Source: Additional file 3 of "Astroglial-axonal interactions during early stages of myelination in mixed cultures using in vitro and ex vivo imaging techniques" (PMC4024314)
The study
The authors follow GFP-tagged glial cells derived from mouse striatal neurospheres, in myelinating cultures and after transplantation into the spinal cord of myelin-deficient shiverer mice, with a focus on astrocytes.

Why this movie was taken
It is the ex vivo part of the work. Neurospheres from β-actin-GFP mice, expressing cytoplasmic GFP (green), were injected into the dorsal spinal cord of a shiverer mouse. Twelve days later the cord was removed and imaged unfixed, kept in warmed, oxygenated medium; the paper describes multiphoton microscopy for its ex vivo imaging. Green marks transplanted cells only; host tissue is unlabelled. No cell-type marker is present, so the authors judge cell type (astrocyte-like) from shape. Single panel. The related figure covers less than 8 min; the exact frame interval and movie length are not given, and there is no clock or scale bar.

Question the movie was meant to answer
Do the shape of transplanted cells and the distribution of their GFP change over minutes in living cord tissue, or stay the same?

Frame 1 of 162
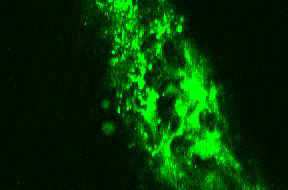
Twelve days after injection, the grafted glia form a dense, elongated colony in the dorsal cord of a shiverer mouse, whose own oligodendrocytes lack myelin basic protein and so cannot build compact myelin. Neurosphere cells can become astrocytes or oligodendrocytes, and without a cell-type marker shape is the only guide here. Several large, intensely GFP-filled bodies with broad, tapering extensions look astrocyte-like. Their branches join or overlap into a mesh around rounded unlabelled spaces, which probably hold host cells, axon bundles or small vessels, none of which carry GFP.

Soluble GFP normally spreads through a cell's cytoplasm, so it reports how much cytoplasm lies at each point. Astrocytes elsewhere reshape fine processes over minutes through actin remodelling, and cytoplasm can shift between soma and branches; the movie asks whether grafted cells do this in living cord.

At the start, the colony has two textures. Beside the smooth, filled cells lies a granular zone of small GFP-bright points, which could be fine processes cut in cross-section, process swellings, or fragments of damaged cells. Two faint, round bodies sit just outside the colony, possibly rounded or dying grafted cells or blebs. One frame cannot show whether any of these structures is moving.

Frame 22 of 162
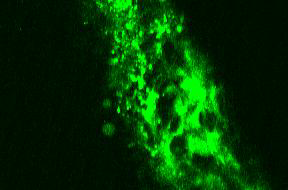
One grafted, astrocyte-like cell changes shape abruptly while its neighbours largely hold still. The large cell in the lower part of the colony first had a tapered, weakly filled flank facing the round unlabelled space. That flank hardly changes until about frame 13, then fills with GFP within some three frames and becomes a broad, blunt lobe that persists. Over the same frames GFP is lost from the cell's underside, so the gap beneath it widens and the body goes from rounded to block-like.

The paired gain and loss suggest that cytoplasm shifted within the cell, perhaps pushed by actomyosin contraction or by the sudden slip of a tethered edge. Slow outgrowth of a protrusion fits such a jump less well, although the frame interval is unknown. The soma is too bright to show whether it lost GFP as well. A local focus shift could expose a different slice of the cell, but the nearby bridging process and most of the granular points keep their positions, which argues against wholesale tissue drift. The stability of those points does not suit rapidly moving processes, but cannot separate stable swellings from debris. Both round bodies outside the colony persist.

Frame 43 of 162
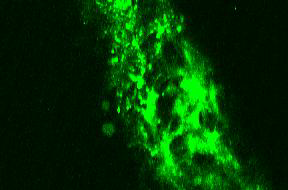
The block-shaped cell keeps its newly filled flank and goes on thinning from below. The lobe facing the round unlabelled space loses no GFP, and its weakly filled fringe advances slightly farther. The loss is on the underside, whose margin recedes a little more, so the gap beneath widens and the bridge between the lobe and the main body becomes thinner. The shallow notch above this bridge dates from the filling of the lobe. The earlier filling therefore shows no reversal here; cytoplasm probably continues to leave the cell's lower part, or that part is slowly rising out of the imaged plane.

The large neighbouring cell above is also changing gently. One of its branches becomes slightly patchier while the tip of that branch begins to creep into the open space beside the elongated cell, as a slowly advancing process would. Near the end of the interval, a notch in the compact cluster beside the elongated cell fills abruptly with GFP, and the smaller round body starts to slip toward the larger one. Most granular points remain bright and in place, so general bleaching or drift explains none of these local changes, though a small local shift in focus is still possible.

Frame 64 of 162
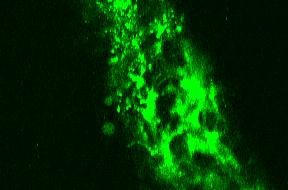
The smaller round body at the colony's edge is mobile, while the grafted network beside it mostly holds its shape. It first slips toward the larger round body by about two-thirds of its own width, then reverses around frames 50 to 53, moves a little more than one width back and toward the granular border, and stays there. Its net displacement is therefore smaller than either leg suggests. The larger round body and the nearby GFP-bright points keep their positions, so tissue drift cannot explain the step. Such a brief, back-and-forth move suits a loosely held cell, bleb or vesicle carried by fluid better than steady crawling, although a second body entering the imaged plane is possible.

The block-shaped cell keeps its filled flank, its notch and the gap beneath it. The neighbouring cell's branch tip creeps slightly farther into the open space before slowing, which fits slow process extension or a branch bending within the imaged plane. A thin process at the colony's lower edge looks a little clearer, continuing a gradual trend since the start, so a slow focus change is as likely as new cytoplasm entering it.

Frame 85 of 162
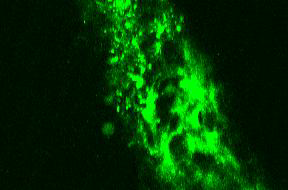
The grafted network has settled into a largely stable phase. The block-shaped cell keeps its filled flank, its notch and the open gap beneath it, with only slight further thinning between its lobes. Its earlier abrupt filling therefore looks like a discrete step followed by slow adjustment, with no sign of rhythmic shape change. The bridging process, the neighbouring somata and most granular points also hold position, as expected if adhesion and cytoskeleton anchor the main branches.

The clearest changes are small and local. A GFP-bright patch beneath the block-shaped cell's gap brightens and creeps toward that gap, and a bright point on a thin process below the elongated cell shifts a short way along it. Both could be swellings moving within fine processes, or processes tilting through the imaged plane.

The smaller round body stays beside the granular border and hardly dims, while its larger neighbour is unchanged. Its outline is harder to follow because it now lies close to the border's own diffuse GFP. This gives no sign that it is leaking its contents or dying.

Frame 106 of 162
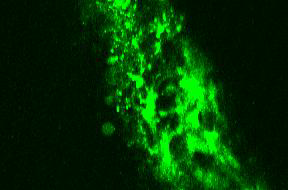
A grafted cell now has a GFP-filled thin process across an unlabelled space that looked open before, the clearest new change since the block-shaped cell filled its flank. Around frames 91 to 93 a small swelling appears near the elongated cell bordering the granular zone, and a strand joins it to the branch of the large astrocyte-like cell within the same few frames. The swelling continues to brighten and then persists. The gap is now split in two.

The branch had been creeping into the gap, so actin-driven extension of its tip is possible. The far swelling is at least as early as the middle of the strand, however, and the shoulder of the branch dims by roughly a quarter as the strand appears. That pairing fits GFP-bearing cytoplasm moving from the branch into a pre-existing fine process, or the branch swinging so that this process enters the imaged plane. Surrounding somata and granular points hold position, so any shift must be local. A narrow, weakly labelled gap remains between the swelling and the elongated cell, so the frames do not show that the two cells touch.

The block-shaped cell stays notched, and the smaller round body remains in place.

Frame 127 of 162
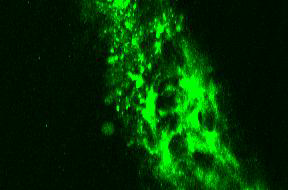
The grafted network is again mostly holding its shape, and the newly visible process across the open space has lasted. Its swelling beside the elongated cell stays in place and the strand still divides the gap, although its thin middle portion loses a little GFP. A passing pulse of cytoplasm would probably have cleared, so this looks more like a process that has stayed filled, or one that has settled in the imaged plane. Persistence alone does not show contact between the two cells, and the narrow, weakly labelled gap beside the elongated cell remains.

The block-shaped cell keeps its filled flank and its notch, while the bridge between its two lobes thins slightly. The elongated cell's lower tail looks somewhat more continuous, but it was already present, so a slight focus change explains this as well as cytoplasm entering it. Both round bodies remain in place. Reshaping in this graft therefore appears local and intermittent, on a stable scaffold of somata and main branches.

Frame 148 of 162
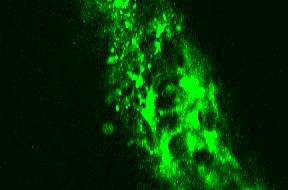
The block-shaped cell is changing shape abruptly again, after a long phase of slow thinning. Around frames 138 to 140 the bridge joining its two lobes loses GFP along its lower edge, and the gap beneath cuts upward toward the notch above. A partly filled cleft now separates the flank lobe from the main body, which narrows to a downward taper, while both lobes themselves stay filled. In the same few frames GFP appears along the lower side of the gap and dims just below, so the gap becomes smaller and rounder.

Cytoplasm has probably left the middle of the cell, while the bright patch beneath the gap shifts toward it or passes cytoplasm into a finer process. The coincidence suggests one local mechanical event, such as a released attachment or a local contraction pulling on both structures. The two lobes could instead belong to overlapping cells that are separating, or a local focus shift could reveal a different slice. The neighbouring somata, granular points and larger round body nearly hold position, so wholesale drift is unlikely. This second abrupt step shows that the cell reshapes intermittently.

The process across the upper gap persists but grows somewhat fainter along its middle, so it has not become a more robust bridge.

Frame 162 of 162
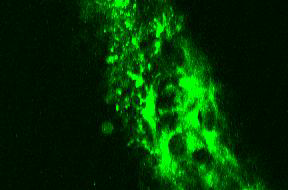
The grafted network ends the movie largely stable, while the cleft in the block-shaped cell continues to deepen slowly. GFP in the bridge between the two lobes keeps falling and does not recover, although some label still joins them. The lobes stay filled and keep their outer positions, so they are not visibly moving apart. One cell with a thinning middle remains the likelier reading, but two overlapping cells cannot be excluded.

The process dividing the upper space is fainter by the end, along both its thin middle and its swelling, but still present in place. This fits a fine, lasting branch that is losing cytoplasm or slowly leaving the imaged plane. The main somata, most granular points and both round bodies also persist.

Across the movie, then, the grafted cells' shape and GFP distribution do change, but locally and intermittently: a few abrupt shifts stand out against slow change around anchored main branches. Cytoplasmic flow, contraction and actin remodelling are probable causes. Small focus shifts remain possible, and nothing here shows contact with axons or myelin formation.

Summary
Twelve days after grafting, GFP-expressing glia form a branched colony in the dorsal shiverer cord. Soluble GFP reports where their cytoplasm lies. Main branches and somata, probably anchored by adhesion and cytoskeleton, stay recognisable while smaller regions change. No clock is shown, so times are frame numbers; the related figure covers under 8 min.

Around frames 13–15, a large astrocyte-like cell abruptly fills its flank beside an unlabelled space while losing GFP from its underside, and becomes block-shaped. The flank stays filled to the end; the underside recedes further by frame 43. Between frames 43 and 54 a small round body outside the colony slips one way, then quickly reverses and settles nearer the colony. Around frames 91–93 a thin process with a swelling becomes visible across an open space as the neighbouring branch dims; it lasts to the end but gradually fades. Around frames 138–140 the middle of the block-shaped cell abruptly loses GFP from below, forming a cleft that is still deepening slowly at frame 162. Cytoplasmic flow, contraction and actin remodelling are probable causes, but none was measured.

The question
The movie answers the question partly. Apparent shape and GFP distribution do change within the movie, but only locally. The block-shaped cell shows this best: flank filling (frames 13–15), underside retraction (13–43) and cleft formation (138–162). The thin process appearing around frames 91–93 is a second case. Its main jump and those of the block-shaped cell each take only about three frames, and each pairs a local gain of GFP with a nearby loss. Most somata and main branches persist between frames 1 and 162.

One imaged plane cannot separate true reshaping from local tissue movement or slow focus change. The granular zone creeps by roughly a fifth of the small round body's width relative to the colony's lower tail and dims by about a tenth, so slow deformation or refocusing is present. It is too gradual to explain the abrupt steps, but a sudden local shift could. Cell type rests on shape alone, so the movie cannot prove that the changing cells are astrocytes.

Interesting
1. The process crossing the upper space appears along most of its length almost at once, with its far swelling among the first parts seen, while the branch beside it dims (frames 91–93). Cytoplasm may have moved from the branch into an existing fine process. I am confident it persists, but unsure whether it filled, grew or entered focus, and a narrow gap still separates it from the elongated cell. Rapid z-stacks with membrane and cytoplasmic labels would distinguish these.

2. The smaller round body slips toward its larger neighbour, then reverses by slightly more than its own width while the neighbour stays put (frames 43–54). It could be a loose cell, a bleb or a large vesicle. I am confident it moved, but not of its identity. Nuclear, membrane-integrity and annexin V labels, imaged in 3D, would test this.

3. Most granular points hold position, and their number hardly changes, while the zone slowly dims (frames 1–162). They could be beaded processes, cross-cut branches or debris; I have low confidence in any one. Membrane labelling, photobleaching recovery to test cytoplasmic continuity, and later electron microscopy could decide.

